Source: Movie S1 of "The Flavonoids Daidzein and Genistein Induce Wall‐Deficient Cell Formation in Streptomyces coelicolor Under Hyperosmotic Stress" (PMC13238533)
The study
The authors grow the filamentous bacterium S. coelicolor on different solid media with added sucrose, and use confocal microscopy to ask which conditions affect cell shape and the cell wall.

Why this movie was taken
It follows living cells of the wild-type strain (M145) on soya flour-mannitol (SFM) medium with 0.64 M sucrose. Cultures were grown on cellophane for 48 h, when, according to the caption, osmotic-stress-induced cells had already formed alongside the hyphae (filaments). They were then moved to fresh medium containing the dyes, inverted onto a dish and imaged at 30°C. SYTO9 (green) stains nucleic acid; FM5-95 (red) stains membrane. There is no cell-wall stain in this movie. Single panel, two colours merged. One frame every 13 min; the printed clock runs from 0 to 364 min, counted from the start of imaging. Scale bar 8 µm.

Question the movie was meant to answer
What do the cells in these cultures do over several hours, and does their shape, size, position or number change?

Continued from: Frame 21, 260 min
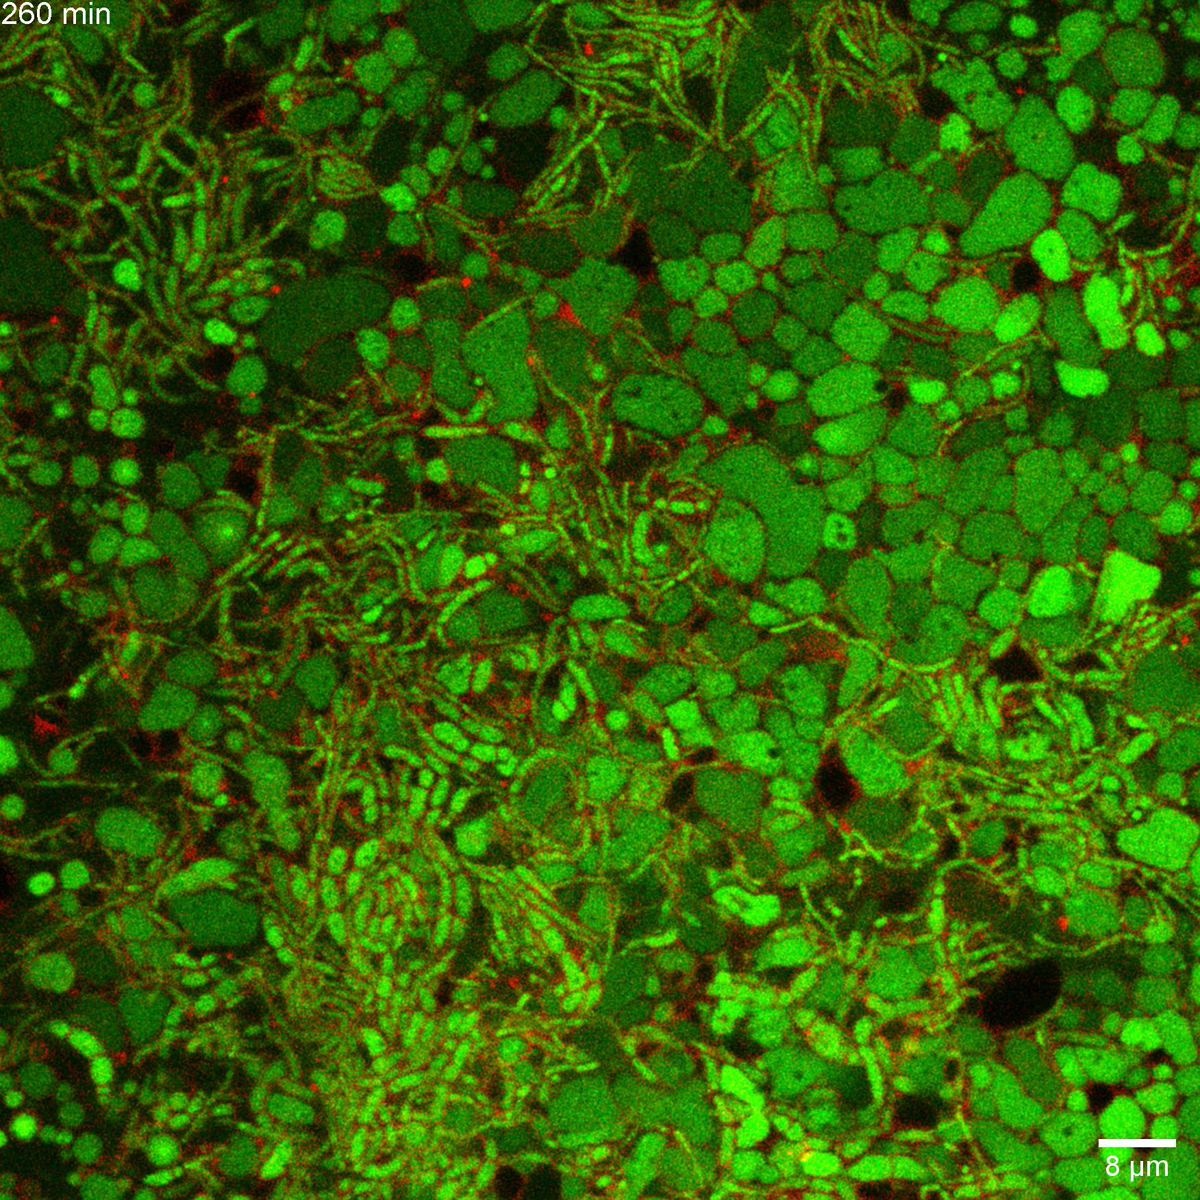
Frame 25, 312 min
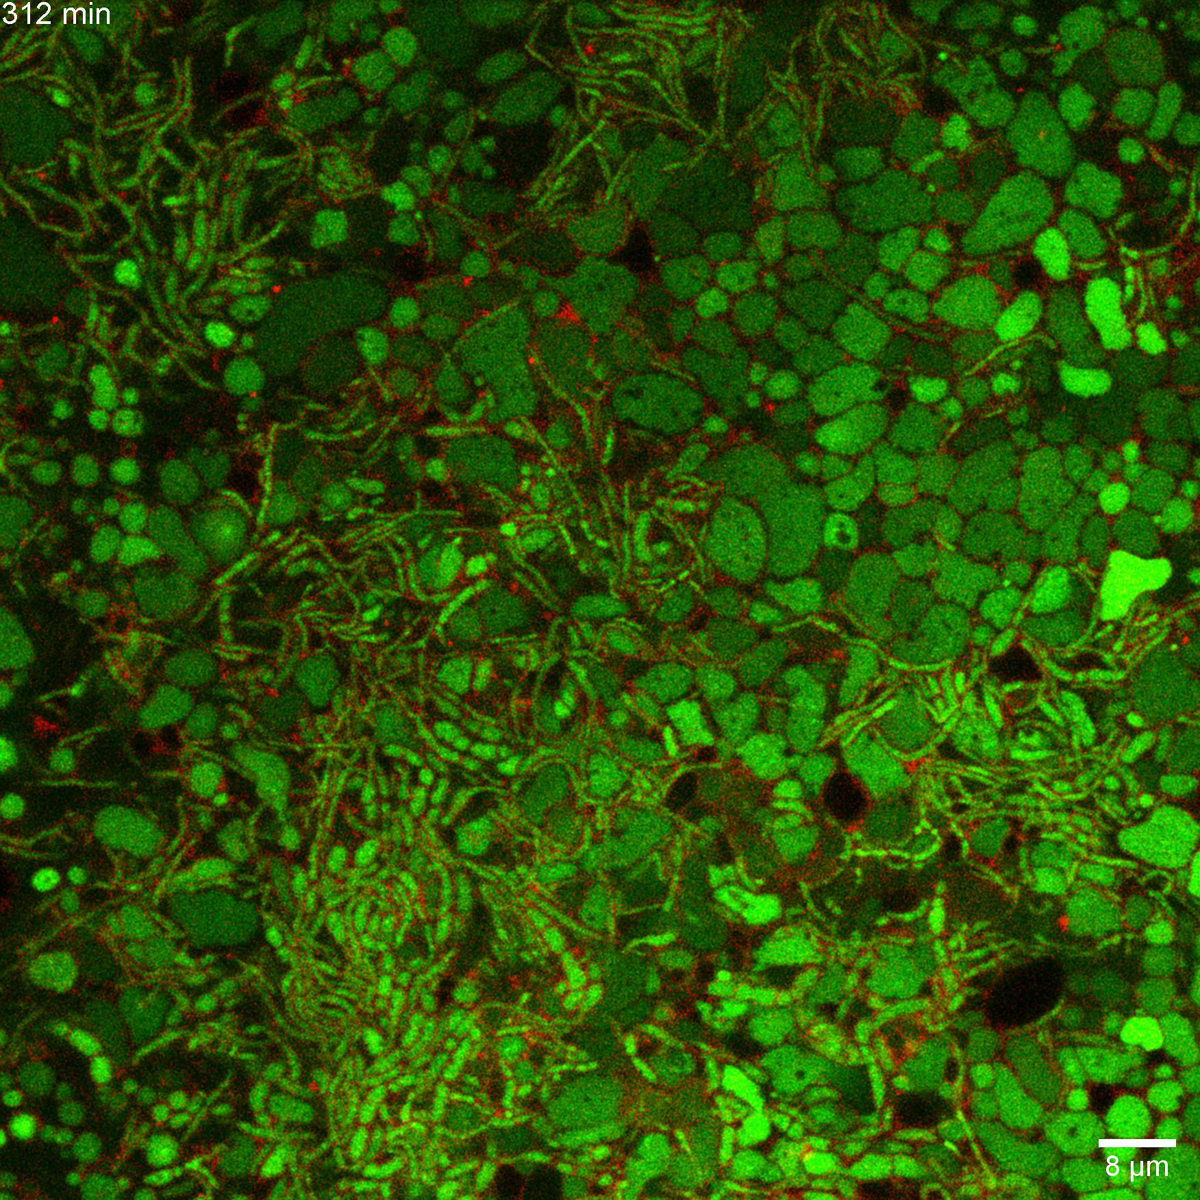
Two more large swollen cells probably lyse, so bursting continues as a sporadic fate while most of their neighbours persist. The roughly 7 µm cell between two small unstained gaps, below the packed patch, still holds SYTO9 at 286 min; by 299 min that stain is largely gone and a diffuse FM5-95 haze fills its place. A larger profile near the lower edge, about 10 by 8 µm, makes a similar switch between 299 and 312 min. Loss of nucleic-acid signal with membrane material left behind fits envelope rupture better than gradual leakage. A slender cell near the first site also vanishes by 299 min, though it may have moved. The haze from the cell that burst earlier below the patch fades, probably as fragments disperse.

Close to that haze, two neighbours come to lie end to end as a dumbbell by 299 min. A shallow SYTO9 dip still marks the join at 312 min, so this is contact, not demonstrated fusion. The bright trapezoidal cell becomes slightly concave, so it may be flaccid or moulded by its neighbours, while the blocky cell beside it continues to fade from the section. SYTO9 and FM5-95 both dim across much of the colony, more likely from bleaching or focus than widespread death. The SYTO9-poor spots persist, and I see no convincing division or hyphal outgrowth.

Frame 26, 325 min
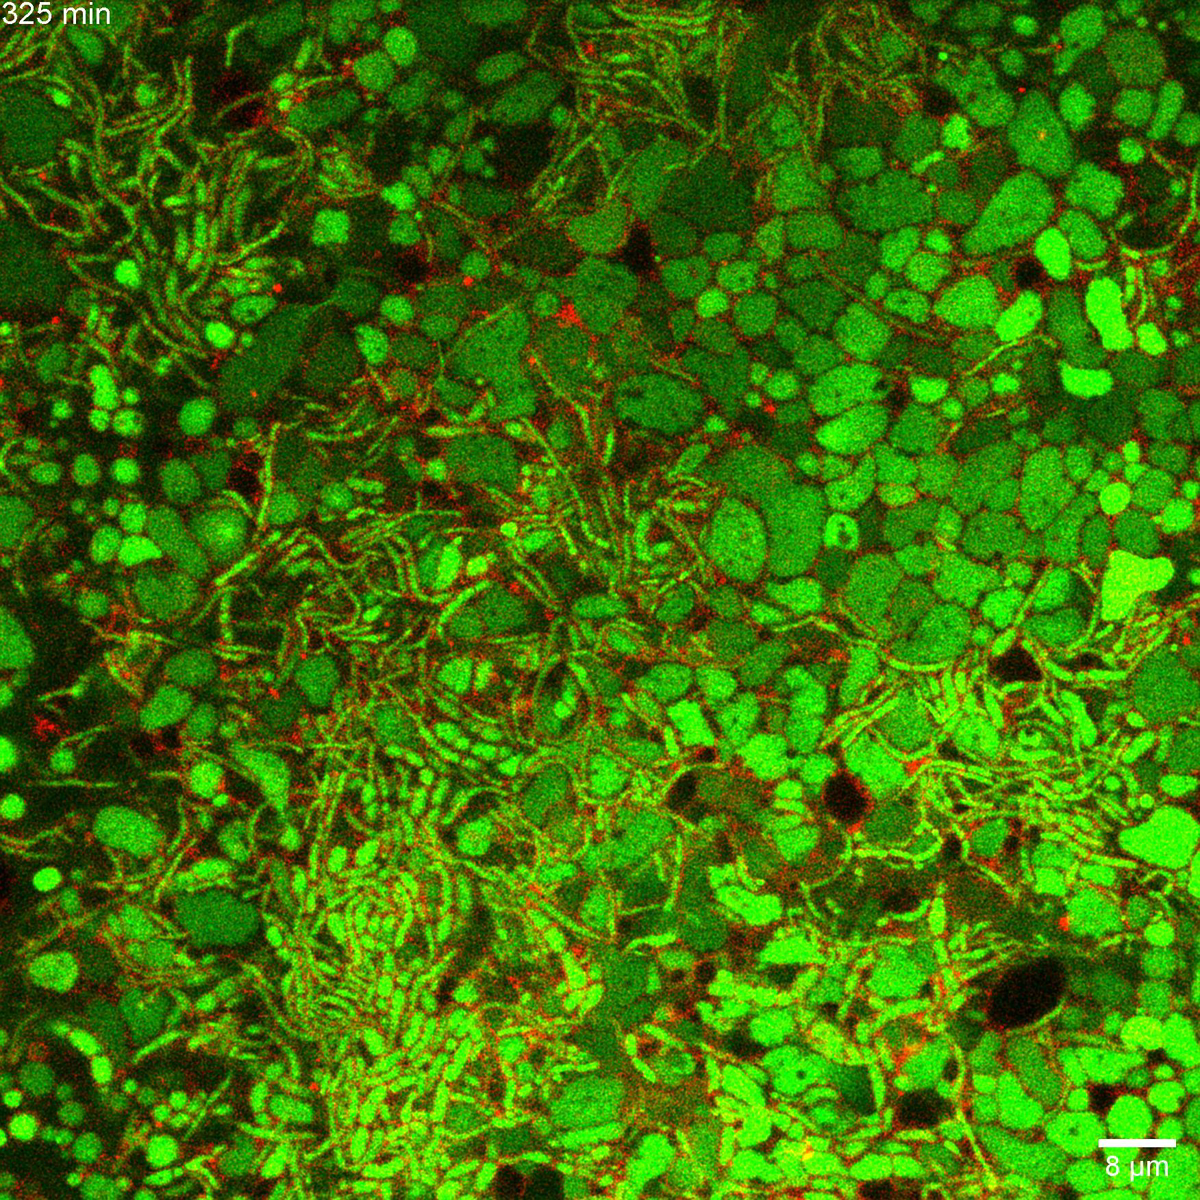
One large, weakly stained cell is displaced and may be pulled in two. The sausage-shaped body beside the upper hyphal mat, about 16 by 9 µm, slides several micrometres toward open space between 312 and 325 min and now lies obliquely. A round cell about 4 µm across at its leading end is probably the same one now found about 6 µm ahead, shoved along.

Where the trailing end of the sausage lay, a rounded body about 4 µm across remains. It matches the large cell's SYTO9 level and is joined to it by a thin, SYTO9-positive strand about 3–4 µm long, with an unstained gap alongside. The large cell's profile has shrunk by about the fragment's area. This could be mechanical scission, with cytoplasm drawn into a tether; wall-deficient Listeria likewise stay linked to offspring by membranous tubes (PMC5123018). A separate cell previously hidden against it, with a fine hypha crossing between them, remains possible, and one focal plane cannot decide.

Nearby hyphae stay put, so the event is local, and passive squeezing is likelier than motility, since streptomycetes are sessile (PMC8397704). SYTO9 and FM5-95 both brighten across the whole field by roughly 40%, which points to illumination or detection, not physiology. The two recently lysed sites stay SYTO9-poor, strengthening the case for rupture. I see no hyphal outgrowth.

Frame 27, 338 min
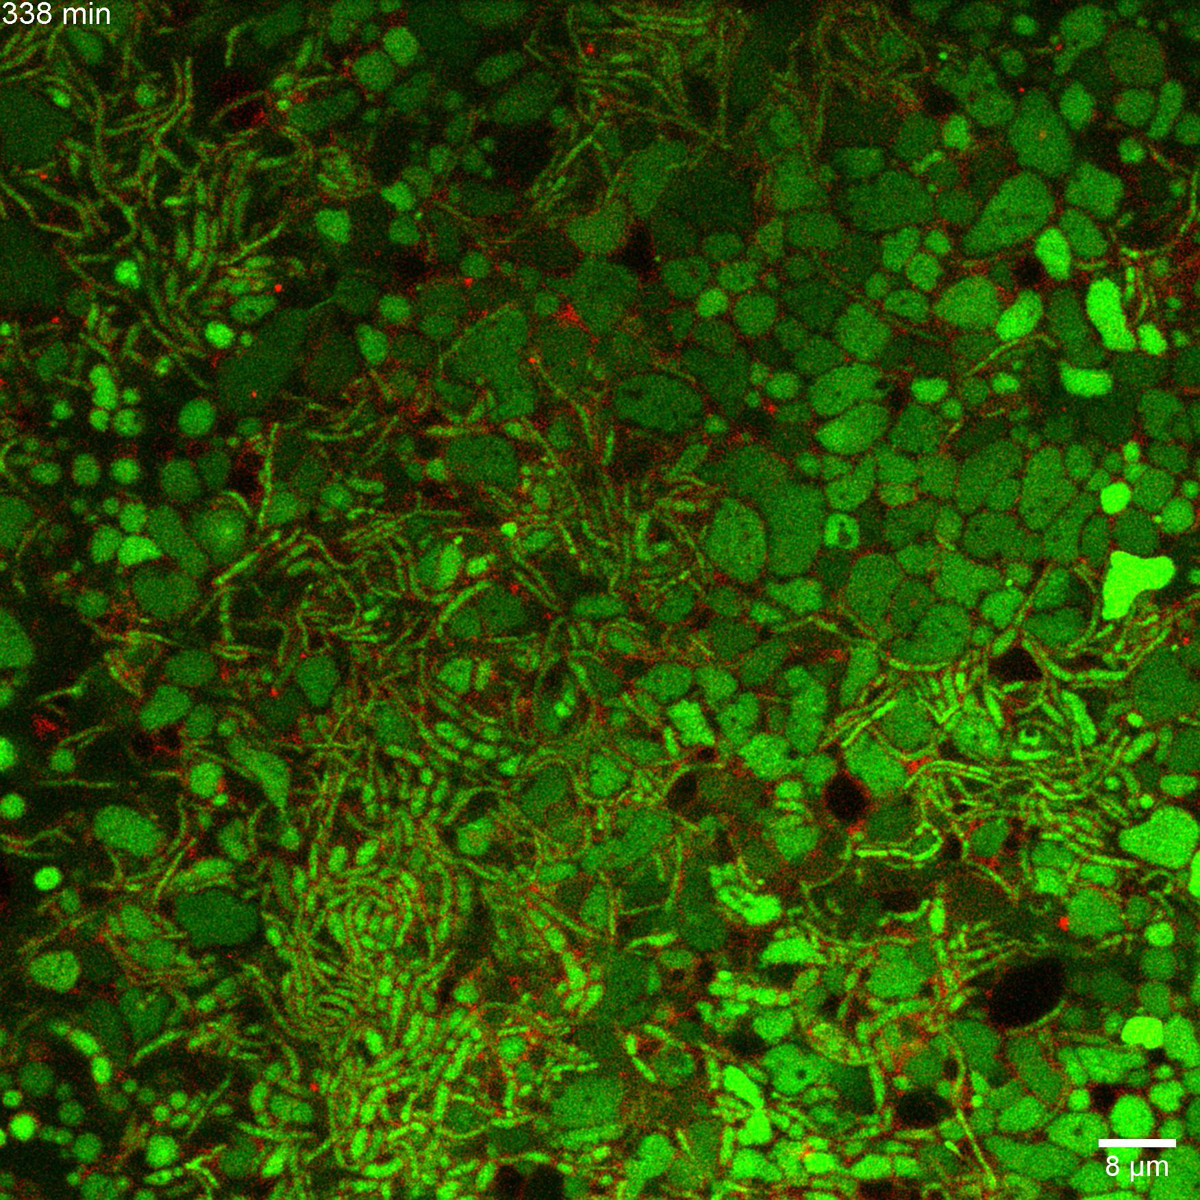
The displaced cell has come to rest, but another cell now shifts beside the largest gap. At 325 min a small oval about 3 by 4 µm lies next to a dim space there; by 338 min a bean-shaped, SYTO9-filled body about 8 by 5 µm fills both places. A bright, elongated neighbour shortens from about 7 to 5 µm, and small cells around it regroup. So large a gain in 13 min is too fast for growth alone. A soft cell slipping in from another depth and pressing its neighbours aside is likelier; merging of small cells cannot be excluded.

Beside the upper mat, the sausage-shaped body keeps its new oblique position. The small rounded body behind it and the fine SYTO9-positive strand between them also persist, so the link is stable over this step and not a passing blur.

Most other cells keep their outlines and neighbours, and SYTO9-poor spots persist inside several. The ruptured site between the two unstained gaps keeps its FM5-95 haze, with no neighbour visibly expanding into it. SYTO9 and FM5-95 return together to their earlier levels, confirming that the preceding brightening was an imaging change. I see no convincing new lysis or hyphal outgrowth, so bursting remains sporadic.

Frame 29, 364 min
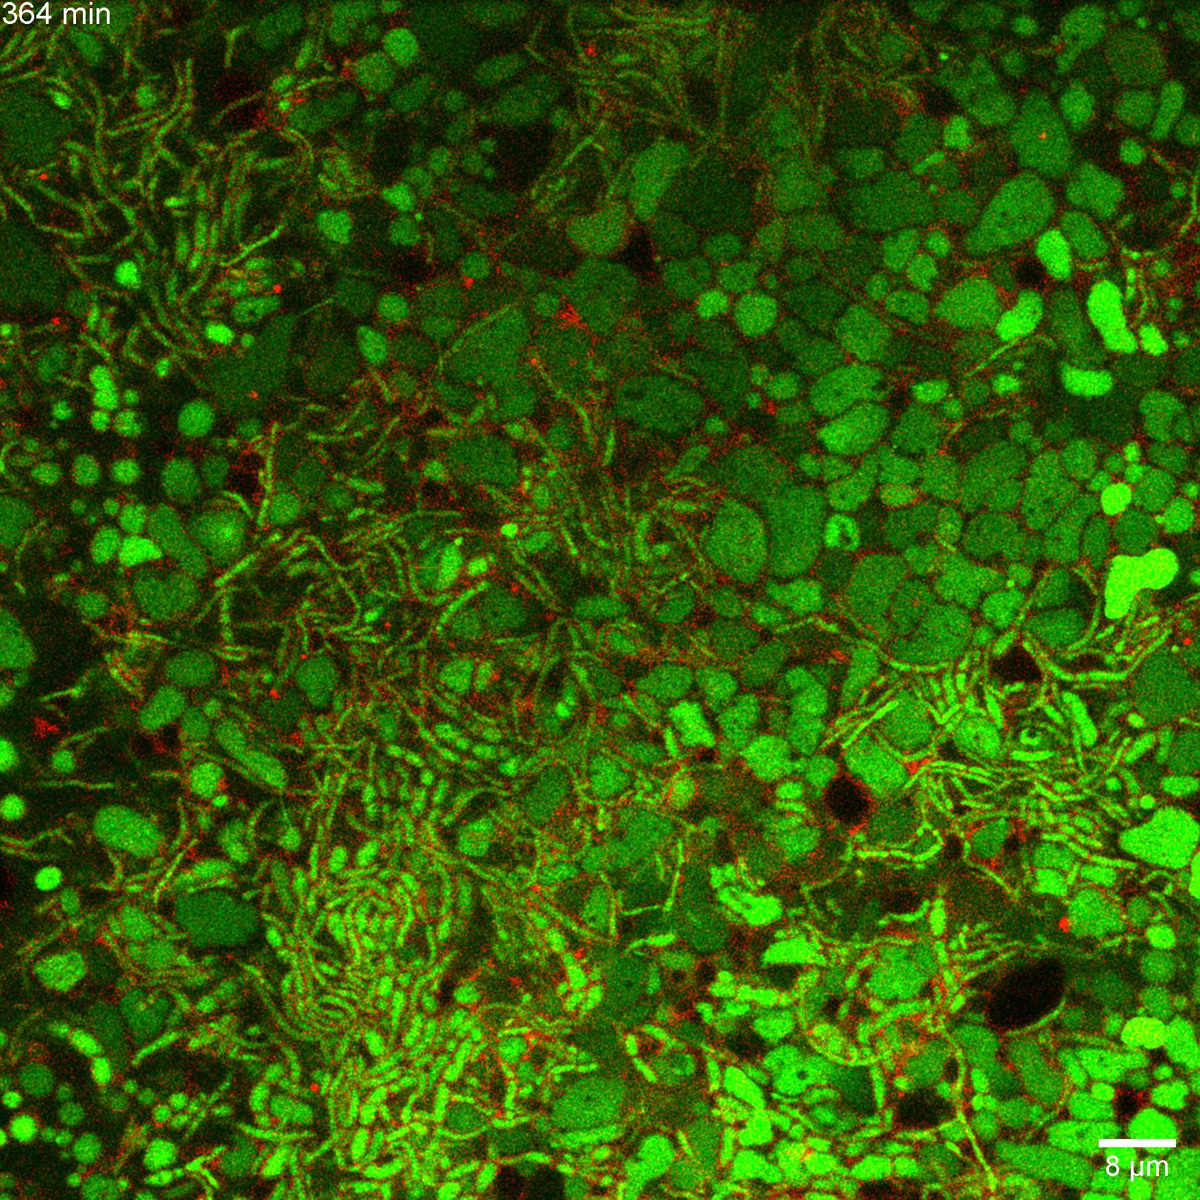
Swollen cells make two more local shifts while most of the colony holds its shape and position. One of the two small gaps beside the burst cell stays open at 351 min, but by 364 min a SYTO9-filled cell about 3 µm across, with FM5-95-rich material at its edge, occupies it. The gap's borders and neighbours stay where they were, so this cell probably slipped in from above or below; the neighbours did not visibly close inward. In the same step, near the lower edge, a round cell about 4 µm across and a smaller one are each displaced about 2 µm as an oval cell comes into view between them. Such jumps fit soft cells being pushed through a crowded space.

The bright trapezoidal cell becomes a little more concave, either because it is flaccid and moulded by its surroundings or because the section through it changes. The large sausage-shaped cell and its small companion are still joined by the thin strand.

I see no convincing new lysis, fusion or hyphal outgrowth. Over six hours, then, the swollen cells mainly persist, deform passively, slip and occasionally burst; one may have been pulled in two. Their numbers show no clear rise, and nothing here establishes proliferation. Persistence alone does not prove viability.

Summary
Streptomyces coelicolor* grows as walled hyphae whose shape depends on turgor and local wall synthesis. On high sucrose, M145 had already formed rounded, SYTO9-filled cells among hyphae by 0 min. More and larger profiles appear by 104 min, but hyphae also come and go, so settling or focal drift probably explains much of this; it slows later but does not stop. Most swollen cells that can be followed persist. Several disappear abruptly: one by 65 min, one by 104 min leaving an empty space, a 14 µm cell by 182 min with a membrane-rich remnant, a small one by 260 min, and probably two more at 286–312 min. Envelope rupture is the likeliest cause; its trigger is unknown. Survivors behave as soft bodies that jump a few micrometres or fill gaps within one 13-min step (for example by 91, 156, 325, 338 and 364 min). During the 325 min shift, one large cell leaves a small rounded body behind, joined by a thin strand that lasts to 364 min. Hyphae persist throughout.

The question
The movie answers partly. The swollen cells mainly persist for six hours; they occasionally lyse, deform and shift locally. One tethered pair at 312–325 min could be mechanical scission, but I saw no repeated division, convincing fusion or hyphal outgrowth, and no sustained rise in number. Loss is clearest at 52–65, 91–104, 169–182 and 247–260 min; displacement at 130–156 and 312–338 min. Size is unresolved early, because changing optical depth and real swelling look alike. In earlier work on this species on a different sucrose medium, similar cells from two altered strains were stable and some lysed, another mutant's cells divided, and wild type made none (PMC12402492), so the cells here behave most like the stable kind. One plane in a crowded colony can hide slow or out-of-plane division. The movie cannot show how the cells formed, whether they lack wall, or whether those that persist are viable.

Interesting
1. The strand joining the large cell to its small companion resembles the membranous tubes that link wall-deficient *Listeria* to offspring (PMC5123018). I am confident the strand persists, not that the cell split. Z-stacks, and photobleaching one body to see whether signal flows from the other, would test this.

2. Several swollen cells hold SYTO9-poor spots, distinct by 208 min, including the 9 by 7 µm oval. They may be internal vesicles, known in wall-deficient *Kitasatospora* (PMC9500057), or lipid stores. I am confident that they persist, not of their identity. A neutral-lipid dye, fluid-phase tracer and electron tomography would separate these.

3. The cells lost by 65 and 104 min were among the brightest with SYTO9, and another bright one becomes concave. Damaged membranes could admit more dye, or these cells may hold more nucleic acid. Confidence is low: dimmer cells also burst, and dead cells stained more strongly in *Pseudomonas* but not in *Staphylococcus* (PMC4337318). Propidium iodide and a chromosome-bound fluorescent protein would test this.

4. Short hyphal compartments form a whorl in the lower mat, visible from about 156 min to the end. Growth under confinement could bend filaments this way, but earlier frames may miss that depth. Z-stacks with a fluorescent tip protein (DivIVA) and a pulse label for new wall would show whether tips are growing there.

